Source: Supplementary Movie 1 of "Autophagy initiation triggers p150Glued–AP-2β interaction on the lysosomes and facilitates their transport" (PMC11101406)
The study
The authors ask whether the kinase complex mTORC1 influences the association of two proteins, the adaptor subunit AP-2β and the dynactin subunit p150Glued (part of the dynein motor machinery), in neurons and in non-neuronal cells. They use the mTORC1 inhibitor rapamycin.

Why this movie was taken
It is the vehicle control (0.1% DMSO, 2 h) for comparison with neurons given rapamycin. Cultured rat hippocampal neurons were transfected on day 5 in vitro and imaged live two days later by spinning disc confocal microscopy at 37 °C. Single merged panel: AP-2β-GFP is green, p150Glued-tdTomato is red, and overlap looks yellow. The analysis concerned axons, but no process is labelled as the axon in the frames. The methods give 1 s between frames for 3 min; the file has 238 frames, so the exact timing is uncertain, and no clock is printed. A scale bar is drawn without a value (the matching figure uses 10 µm).

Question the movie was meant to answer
How are AP-2β and p150Glued distributed in the processes of a control neuron, and how do the labelled objects behave over time?

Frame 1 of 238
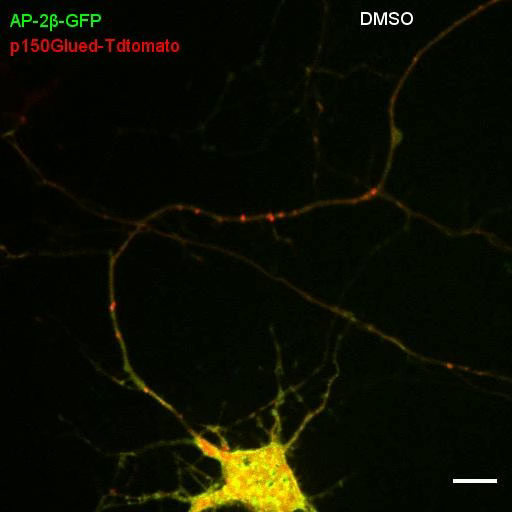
This transfected hippocampal neuron has to move cargo between its cell body and processes many cell-body widths long. AP-2, which contains the β subunit tagged here, is best known for linking cargo and clathrin at the plasma membrane during endocytosis. p150Glued is the large dynactin subunit that binds microtubules and dynein, and dynactin lets dynein carry cargo toward microtubule minus ends, which in axons means toward the soma. In earlier work on neurons, AP-2β bound p150Glued and AP-2 travelled retrogradely with autophagosomes (PMC5385568), so AP-2 can act as a link to the retrograde motor. The study asks whether mTORC1 affects that association; with only DMSO here, mTORC1 has not been inhibited, so this cell gives the baseline.

Both proteins fill the soma, where their overlap probably owes much to crowding and expression level and is weak evidence of binding. The long, smooth process that leaves the soma and branches far away is probably the axon. Along it, p150Glued gathers into discrete spots on a dimmer continuous signal from both proteins, probably dynactin on cargo or clustered on microtubules. AP-2β looks more even there, and most spots are dominated by p150Glued, though a few near the soma look more mixed. The short, branched processes near the soma carry relatively more AP-2β. A single frame cannot say which spots are moving.

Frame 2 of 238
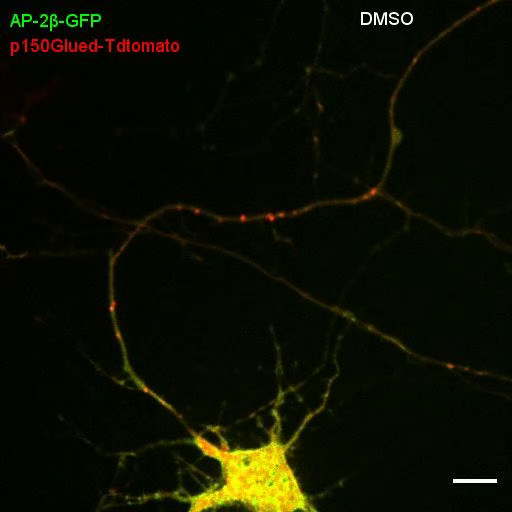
The p150Glued-rich spots along the probable axon hold their places over this single step. The pair midway along it, the one at the distal branch point and those nearer the soma all sit where they were, with no clear displacement. In other neurons, dynein cargo in a run often covers about a micrometre per second. If the scale bar is 10 µm and the step is about 1 s, a run at that speed should be just visible here, so the brightest spots are probably paused, tethered or slow for now. They could equally be dynactin clusters on microtubules that carry no cargo. One step cannot separate a brief pause from stable anchoring.

AP-2β remains spread along the same process, without new spots joining the p150Glued ones. The slight shifts in colour balance in the soma are no larger than frame-to-frame noise and do not show a change in association.

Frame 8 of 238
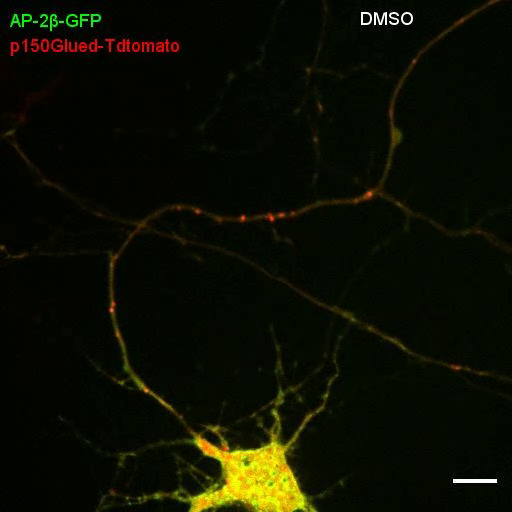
Retrograde-type transport runs fastest on the distal branch that bears a swelling. There a p150Glued cluster travels about 4.5 µm toward the branch point, if the bar is 10 µm, at roughly 0.75 µm/s with 1 s frames, as expected of dynein pulling cargo with few interruptions. The cluster at the branch point itself also leaves its resting place, but creeps only about 1 µm into the shared stem toward the soma, under 0.2 µm/s. A load that stalls repeatedly, or opposing kinesins, could explain the slower pace; so could local rearrangement at the junction. Another cluster, on the long process that crosses the field, shifts by about 1.5 µm early and then holds. The soma of that process is not identifiable, so its movement cannot be called retrograde or anterograde.

The midway pair and the clusters nearer the soma remain in place, so pauses and runs coexist in one axon. AP-2β's signal lifts slightly wherever a bright p150Glued cluster sits, but channel bleed in the merged video could give most of that, so joint movement is unresolved.

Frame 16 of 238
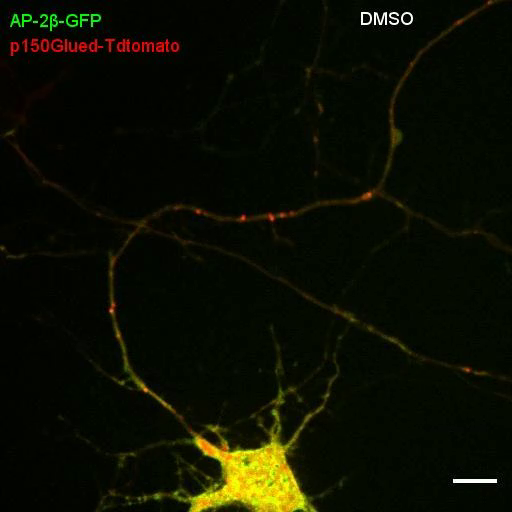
On the axon between the midway pair and the crossing, a faint p150Glued cluster leaves its rest and runs about 4 µm somaward, if the bar is 10 µm. It starts near 0.2 µm/s and exceeds 1 µm/s at the end, if frames are 1 s apart, closing on a brighter cluster that has not moved. A stationary start followed by such acceleration fits dynein engaging on cargo that had been held.

The cluster on the crossing process starts moving again, so its earlier halt was a pause. It gains about 2.3 µm in the same direction as before, away from the crossing with this cell's short processes, mostly in the first four steps at roughly 0.45 µm/s, and then rests. Which motor pulls it stays open, because dynactin can also ride on kinesin-driven cargo and the polarity of this process is unknown.

The branch-point cluster has nearly stalled, and the cluster that ran on the swelling-bearing branch is now pausing. The midway pair and the bright pair nearer the soma have not moved, in keeping with tethering or long pauses.

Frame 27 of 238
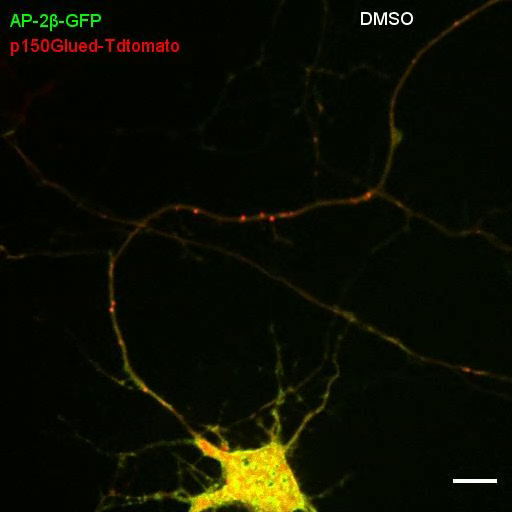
Several p150Glued clusters now travel toward the soma in the probable axon, and resting clusters act as sources and destinations. A small cluster separates from the distal member of the midway pair and travels about 2 µm somaward, if the bar is 10 µm, at roughly 0.3 µm/s while it moves. That spot was therefore probably two unresolved clusters rather than one tethered unit. Another small cluster breaks from the branch-point cluster and covers about 2.5 µm in three steps before resting. The cluster that had been closing on a stationary one between the pair and the crossing arrives and merges with it or becomes unresolvable.

Farther out, on the swelling-bearing branch, a cluster advances about 6 µm toward the branch point, much of it near 1 µm/s if frames are 1 s apart, and a fainter one on the proximal axon drifts about 1.7 µm somaward. A shared direction with speeds from a crawl to 1 µm/s suggests dynein pulling against variable drag or opposing kinesins, and argues against one common drift of the axon.

Both bright midway spots stay put, so fixed and moving clusters share the same stretch. The cluster on the crossing process has halted again.

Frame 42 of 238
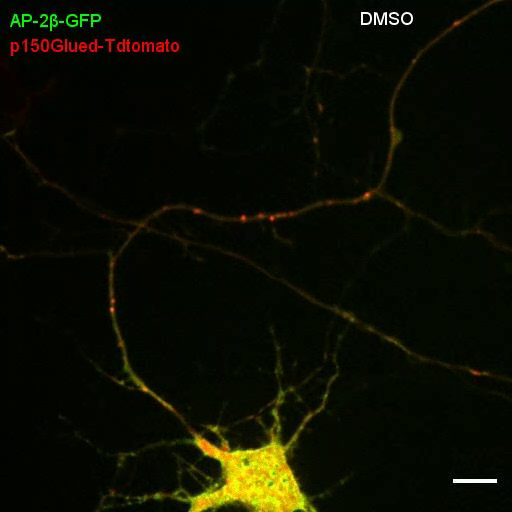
The small p150Glued cluster that left the branch point makes the longest run here, about 6 µm somaward along the shared stem, if the bar is 10 µm, averaging nearly 0.4 µm/s at 1 s per frame. Near the distal bend, another small cluster creeps about 2.5 µm in the same direction at about half that speed. Cargo that shares one axon thus moves at different paces, as expected if each is pulled and held up independently.

Movement is not purely somaward. In the proximal pair, the member nearer the soma holds still while the other shifts about 0.5–0.7 µm away from it, mostly in the first half of the interval, then stops. A kinesin acting on dynactin-bearing cargo, or slack in an elastic tether, could explain so short a step. The cluster that left the distal midway spot has stalled, while the two bright midway spots stay fixed.

On the crossing process, the cluster rests, then moves about 2 µm in its original direction, mainly late, as expected of cargo that pauses and runs.

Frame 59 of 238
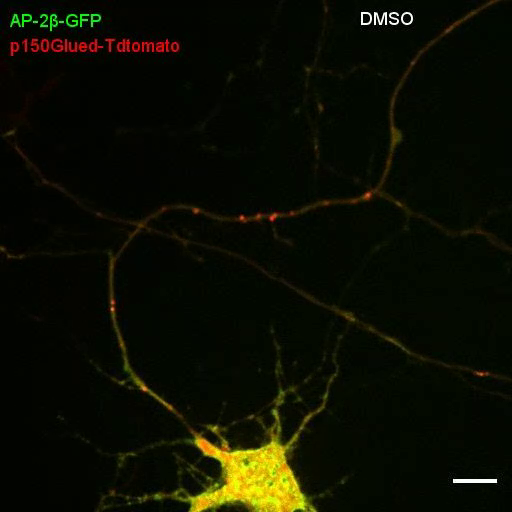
The proximal axon pair now draws back together, so the outward step of one member was not the start of a sustained anterograde run. That member returns about 0.5 µm toward its fixed partner, early in the interval, and then jitters. Such a small back-and-forth fits an elastic tether or a tug-of-war between dynein and kinesin, and the movie cannot separate the two.

Just beyond the midway pair, one of the faint p150Glued clusters rests and then runs about 2.5 µm somaward in the last seven steps, if the bar is 10 µm, at nearly 0.4 µm/s with 1 s frames. It meets the distal bright spot and becomes a shoulder on its far side, while a fainter neighbour stays behind. The two could be colliding at an obstacle or merely passing unresolved.

The cluster that ran from the branch point now rests on the stem. On the swelling-bearing branch, a cluster gains about 2.5 µm toward the branch point. The cluster on the crossing process gains a little over 1 µm in its original direction, at only about 0.1 µm/s. The other bright axonal clusters hold.

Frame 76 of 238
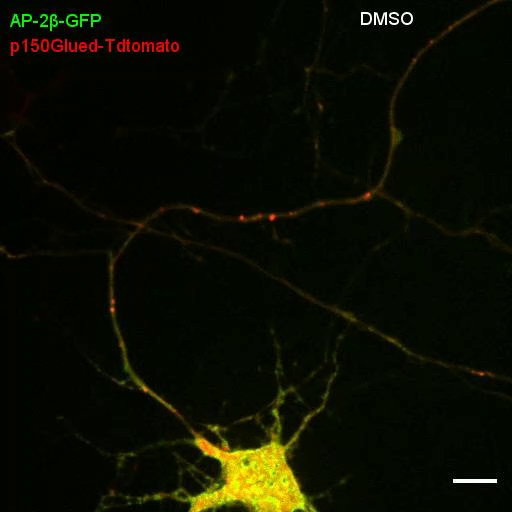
On the swelling-bearing distal branch, a p150Glued cluster makes the interval's longest advance, nearly 5 µm toward the branch point, if the bar is 10 µm. Most of it comes in the first seven steps, close to 0.5 µm/s at 1 s per frame. A fainter cluster between the swelling and the branch point follows with about 4 µm in the second half. Both fit interrupted dynein-driven runs.

Nearer the soma, the fixed clusters seem to act as stopping points. The shoulder on the distal midway spot disappears, leaving one compact spot, and no cluster emerges on its soma side. The incoming cluster has therefore probably stopped there, though two objects closer than the resolution limit would look the same. The cluster resting on the stem drifts slightly outward, then about 1.5 µm somaward.

On the crossing process, a small cluster splits from the leading one and backs away by about 1.5 µm while the leader rests. Opposite movements of two parts of one cluster suggest that different motors, or tracks of different polarity, act there. The proximal pair spreads again by a few tenths of a micrometre.

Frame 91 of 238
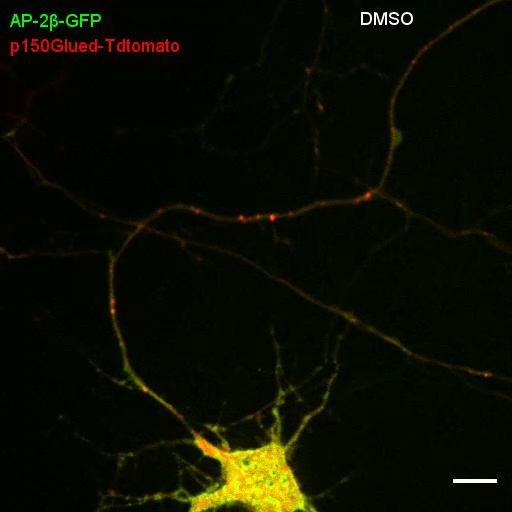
The crossing-process p150Glued cluster leaves its latest pause and gains about 1.2 µm in its original direction, if the bar is 10 µm, averaging under 0.1 µm/s at 1 s per frame. The small cluster that split from it stays behind and edges the other way, so the two are now a few micrometres apart. Often-stalled motors pulling separate cargoes fit this better than drift of the process, although the motors remain unidentified. On the swelling-bearing branch, another cluster creeps about 2 µm toward the branch point.

In the proximal axon pair, the gap widens again, this time mainly because the soma-side member shifts a few tenths of a micrometre somaward. Neither partner is therefore rigidly fixed, which corrects the view of that member as a stationary anchor; both may be on short tethers or in a motor tug-of-war. On the stem, the small cluster steps outward by nearly 2 µm and back, a clearer sign of opposing forces. The bright midway spots and branch-point cluster hold.

The axon base also stays richer in p150Glued relative to AP-2β than the rest of the soma. Somaward delivery could contribute, but no cluster is clearly seen arriving.

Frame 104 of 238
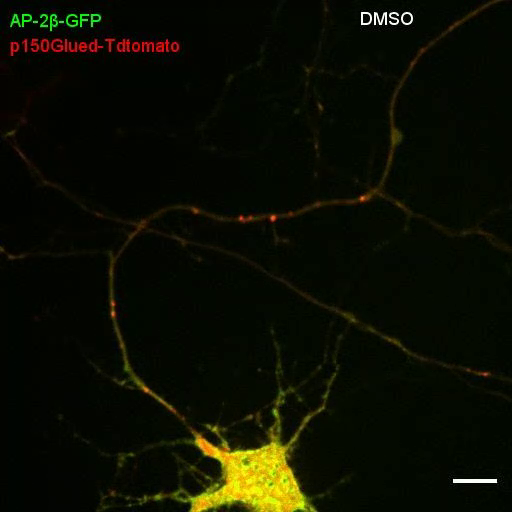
Three stalled p150Glued clusters on the axon resume moving toward the soma, so their long rests were pauses rather than permanent anchoring. The longest run belongs to a small cluster between the midway pair and the crossing, which covers nearly 5 µm toward the crossing, if the bar is 10 µm, at about 0.35 µm/s with 1 s frames. The branch-point cluster gains about 1.5 µm, nearly all of it late and at roughly 0.2 µm/s. This revives the case for intermittent retrograde transport there, which seemed weaker when it stalled. Between the midway spots, the small cluster that earlier left the distal spot advances nearly 2 µm. Most of this comes in one brief mid-interval burst near 0.4 µm/s, then it halts beside the soma-side spot. Fast bursts between rests fit dynein engaging intermittently better than steady drift, and halting there supports the idea that resting clusters mark obstacles or docking sites.

The proximal pair shifts about half a micrometre somaward together, its gap nearly unchanged, perhaps as one linked unit or with local axon movement. The leading crossing-process cluster rests.

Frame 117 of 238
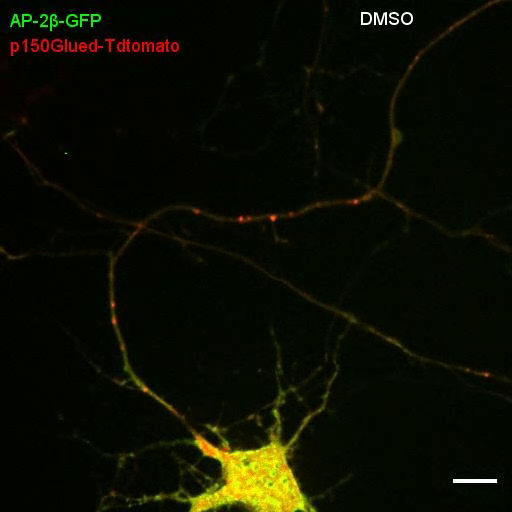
Retrograde-type movement now shows at three separate places along the axon, which strengthens the case for intermittent dynein-driven transport. In the proximal pair, the soma-side p150Glued cluster advances about 1.6 µm somaward, if the bar is 10 µm, while its partner barely shifts. It starts slowly, then reaches roughly 0.2 µm/s in the second half at 1 s per frame, and the gap grows from just over 2 to about 3.6 µm. This weakens the earlier idea that the two form one linked unit; a short tether would have to have yielded, or a motor has gained the upper hand.

The branch-point cluster continues its somaward creep by about 1.8 µm, so its last advance was not an isolated step. On the swelling-bearing branch beyond it, a faint cluster shifts a similar distance toward the junction. The bright midway spots hold, and the crossing-process cluster hardly moves. A faint rise in AP-2β's signal travels with the proximal mover, so this is a candidate for joint movement, but most of the rise could be channel bleed from p150Glued.

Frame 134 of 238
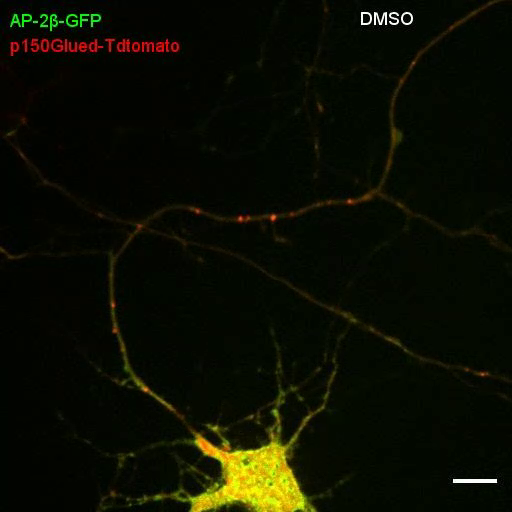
Somaward transport continues in axonal p150Glued clusters, so their latest moves were not isolated slips. On the swelling-bearing distal branch, a cluster that had long rested advances about 4 µm toward the junction, if the bar is 10 µm, averaging over 0.2 µm/s at 1 s per frame, and a second gains about 1.5 µm. In the proximal pair, the soma-side cluster advances another 2 µm, averaging just over 0.1 µm/s, then slows to a near halt. Its partner holds, and the gap grows to nearly 6 µm. A short elastic tether between them is now unlikely; the mover is probably independent cargo on which dynein has gained the advantage. The branch-point cluster creeps a little over 1 µm further, and the midway spots remain fixed.

The leading crossing-process cluster steps back about 0.7 µm, so its movement is not strictly one-way. Opposing motors or recoil could do this. AP-2β's slight rise stays with the proximal mover through its run, as weak co-transport would predict, but it is still too small to separate from bleed.

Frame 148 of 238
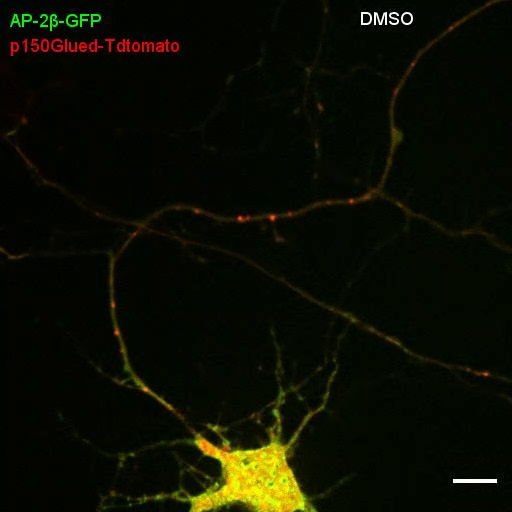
A p150Glued cluster at the point where the axon meets the crossing process continues about 2 µm somaward along the axon, if the bar is 10 µm. Its path past the intersection identifies it as axonal cargo. The average of roughly 0.1 µm/s at 1 s per frame again fits a slow or frequently interrupted dynein run. On the swelling-bearing distal branch, a faint cluster moves nearly 3 µm toward the junction, and between the midway pair and the crossing a small cluster leaves a resting one and gains about 3 µm somaward.

On the other distal branch, a faint cluster instead runs about 5 µm away from the branch point and leaves view, at roughly 1 µm/s. This is the clearest anterograde run so far, and it suggests that some dynactin travels outward on kinesin-driven cargo.

Earlier movers are now pausing. The soma-side member of the proximal pair gains only about 0.6 µm, then rests while its partner holds. The branch-point cluster halts after its long creep. The leading crossing-process cluster recovers its backward step, so that reversal did not begin a sustained return. The bright midway spots remain fixed.

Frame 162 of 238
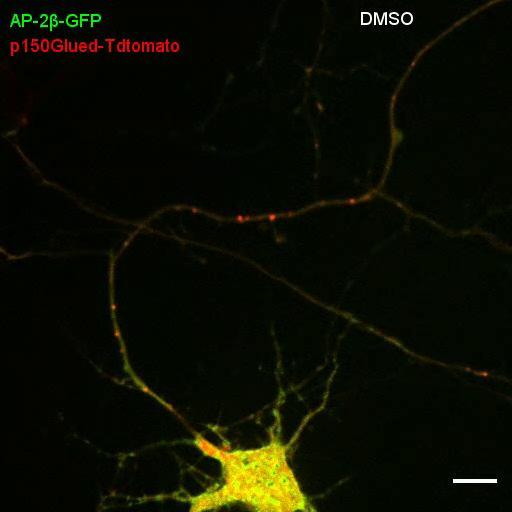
The fastest somaward transport here is on the swelling-bearing distal branch, where a p150Glued cluster runs about 7 µm toward the branch point in the first eight or so steps, if the bar is 10 µm. That is over 0.8 µm/s at 1 s per frame, within the range of processive dynein cargo in other neurons, and it then stops abruptly behind another resting cluster. Slow averages elsewhere therefore reflect interruptions rather than a limit on the motors in this cell. A second cluster on the branch moves about 1.5 µm, mostly early.

The cluster that recently passed the crossing gains about 3 µm toward the proximal bend, averaging about 0.2 µm/s, somewhat faster than before and in the same direction.

The proximal pair shifts less than half a micrometre somaward with its gap little changed, so the soma-side member's run has not resumed. The branch-point cluster, bright midway spots and crossing-process cluster hold. A more mixed AP-2β/p150Glued spot on the proximal axon also stays put, showing overlap without transport.

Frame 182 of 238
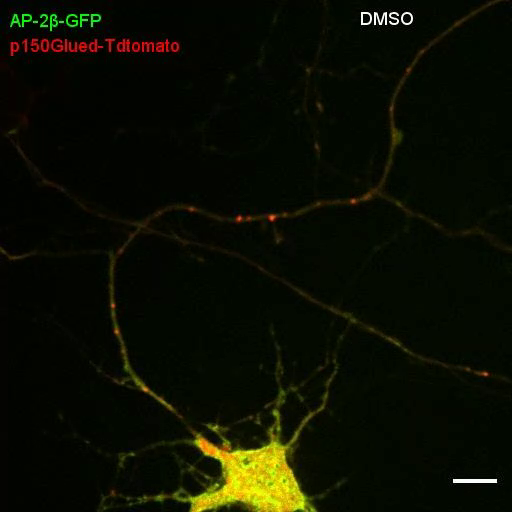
Somaward p150Glued traffic continues at mixed speeds. Between the midway pair and the proximal axon, a small cluster leaves its pause and covers about 5 µm in the first half of the interval, if the bar is 10 µm, near 0.5 µm/s at 1 s per frame, then rests. On a thin process near the branch point, another runs about 8 µm in roughly as many steps and then slows; whether that process belongs to this axon is unclear.

On the swelling-bearing branch, three faint clusters creep about 1–2.5 µm toward the junction, roughly 0.1 µm/s. The swelling beside them and the junction stay put, so the axon itself is not being dragged. Slow dynein-driven cargoes fit, though a shared sliding of microtubules could look similar.

The cluster that passed the crossing gains another 2 µm toward the proximal bend, at half its previous speed. A cluster on the soma side of the midway pair advances nearly 1 µm. In the proximal pair, the soma-side member instead creeps about half a micrometre outward, as opposing motors or recoil might produce. The bright midway spots, branch-point cluster and crossing-process cluster hold.

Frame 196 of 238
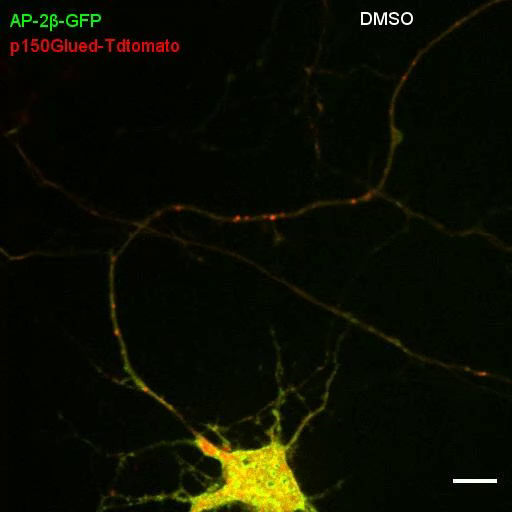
Intermittent somaward transport continues, and the pause-run pattern is now clear in the p150Glued cluster approaching the proximal bend. It rests for much of the interval, then covers about 2 µm late, at roughly 0.4 µm/s if the bar is 10 µm and frames are 1 s apart. Low averages like its earlier one can therefore hide faster dynein-like runs between rests, although not every cluster need behave this way.

The smaller cluster on the soma side of the midway pair gains about 3 µm after a brief rest and moves fastest at the end. On the swelling-bearing distal branch, two faint clusters advance about 2 and 3 µm toward the junction. Their unequal distances weaken the idea of one shared microtubule slide and favour separately moving cargo. On the thin process, the cluster that ran earlier is moving again by the end.

At the distal midway spot, a small cluster begins to separate on the soma side in the last few steps. The spot itself, the proximal pair and the branch-point cluster hold, and the crossing-process cluster makes no clear net move.

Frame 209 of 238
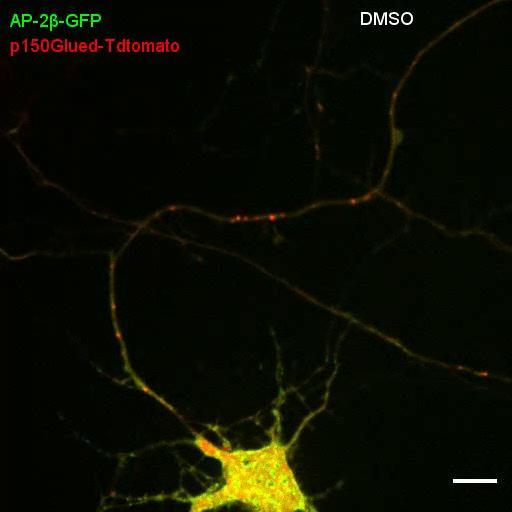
Somaward transport of p150Glued clusters continues, and the swelling-bearing distal branch carries the longest axonal movement. A cluster there covers about 4.5 µm toward the junction, if the bar is 10 µm, averaging about 0.35 µm/s at 1 s per frame, as expected if dynein-driven cargo is less interrupted for a while. On the thin process, another cluster runs about 5 µm in a few steps and stops at a stationary one.

The distal midway spot releases a small cluster that advances about 2 µm somaward and halts before the soma-side spot. This is the second such release from that site, which fits a temporary docking point better than a fixed anchor. Just somaward of the soma-side midway spot, another small cluster becomes distinct.

The cluster between the midway pair and the crossing gains only about 1.3 µm, so its late acceleration did not last. Another rounds the proximal bend and stops. In the proximal pair, the soma-side member creeps about 0.7 µm somaward, undoing its earlier outward shift. On the crossing process, the smaller cluster backs away from the resting leader by another 1–1.5 µm, widening their gap. The branch-point cluster holds.

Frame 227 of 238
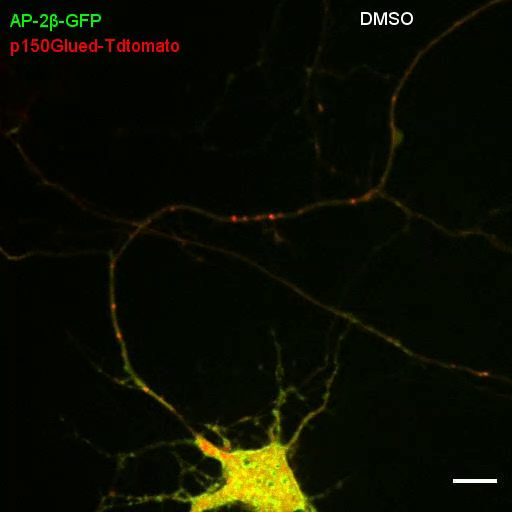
The soma-side bright midway p150Glued cluster, which had been drifting only very slowly, steps about 0.8 µm toward the soma if the bar is 10 µm. It closes on the small cluster just ahead, so two spots become one compact spot, mainly late. A brief dynein pull, or a tether giving way, could explain the step. The small cluster probably merged with it or became unresolvable.

Elsewhere, faint clusters carry the traffic. On the swelling-bearing branch, two advance about 3 µm toward the junction, one of them reaching the edge of the swelling, while the cluster that led the last run creeps under 1 µm. On the stem between branch point and midway pair, another moves about 3 µm somaward, and near the crossing a small one gains about 2 µm. On the thin process, an elongated cluster weakens and a faint spot appears about 5 µm further along, probably part of it moving toward the junction.

On the crossing process, the smaller cluster backs away by another 1.5 µm, dimming, then rests, while the leader holds. The distal midway spot, proximal pair and branch-point cluster also hold.

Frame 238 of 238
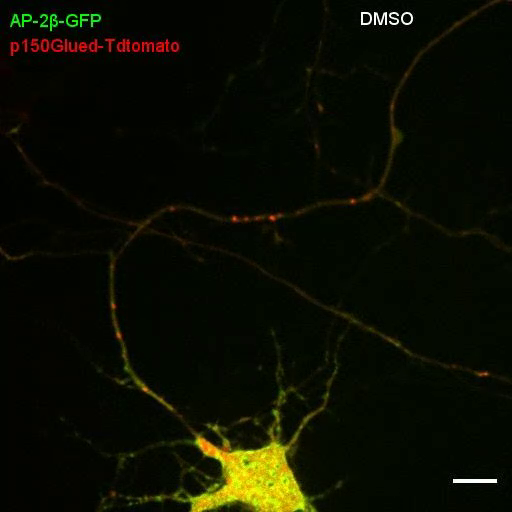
Transport is mostly paused among the bright clusters as the recording ends. The two bright midway p150Glued spots move by only about 0.1–0.2 µm, so the recent step of the soma-side one did not start a run. Small clusters between them, the proximal pair, the branch-point cluster and both crossing-process clusters also hold. The distal branch is not silent: one cluster there restarts late and gains nearly 2 µm toward the junction, if the bar is 10 µm, while another loses contrast as it enters the signal of the swelling. On the thin process near the branch point, a spot becomes clearer without a traceable path.

Over the whole movie, this control neuron's probable axon shows long p150Glued pauses broken by mostly somaward advances, from slow creeps to runs near 1 µm/s, as expected of intermittent dynein-driven transport, although motor activity was not tested. AP-2β stays largely diffuse. Its signal rises slightly with the brighter movers, but much of that rise can be bleed in the merged video. Weak co-transport therefore remains possible, and any mTORC1 effect requires the rapamycin comparison.

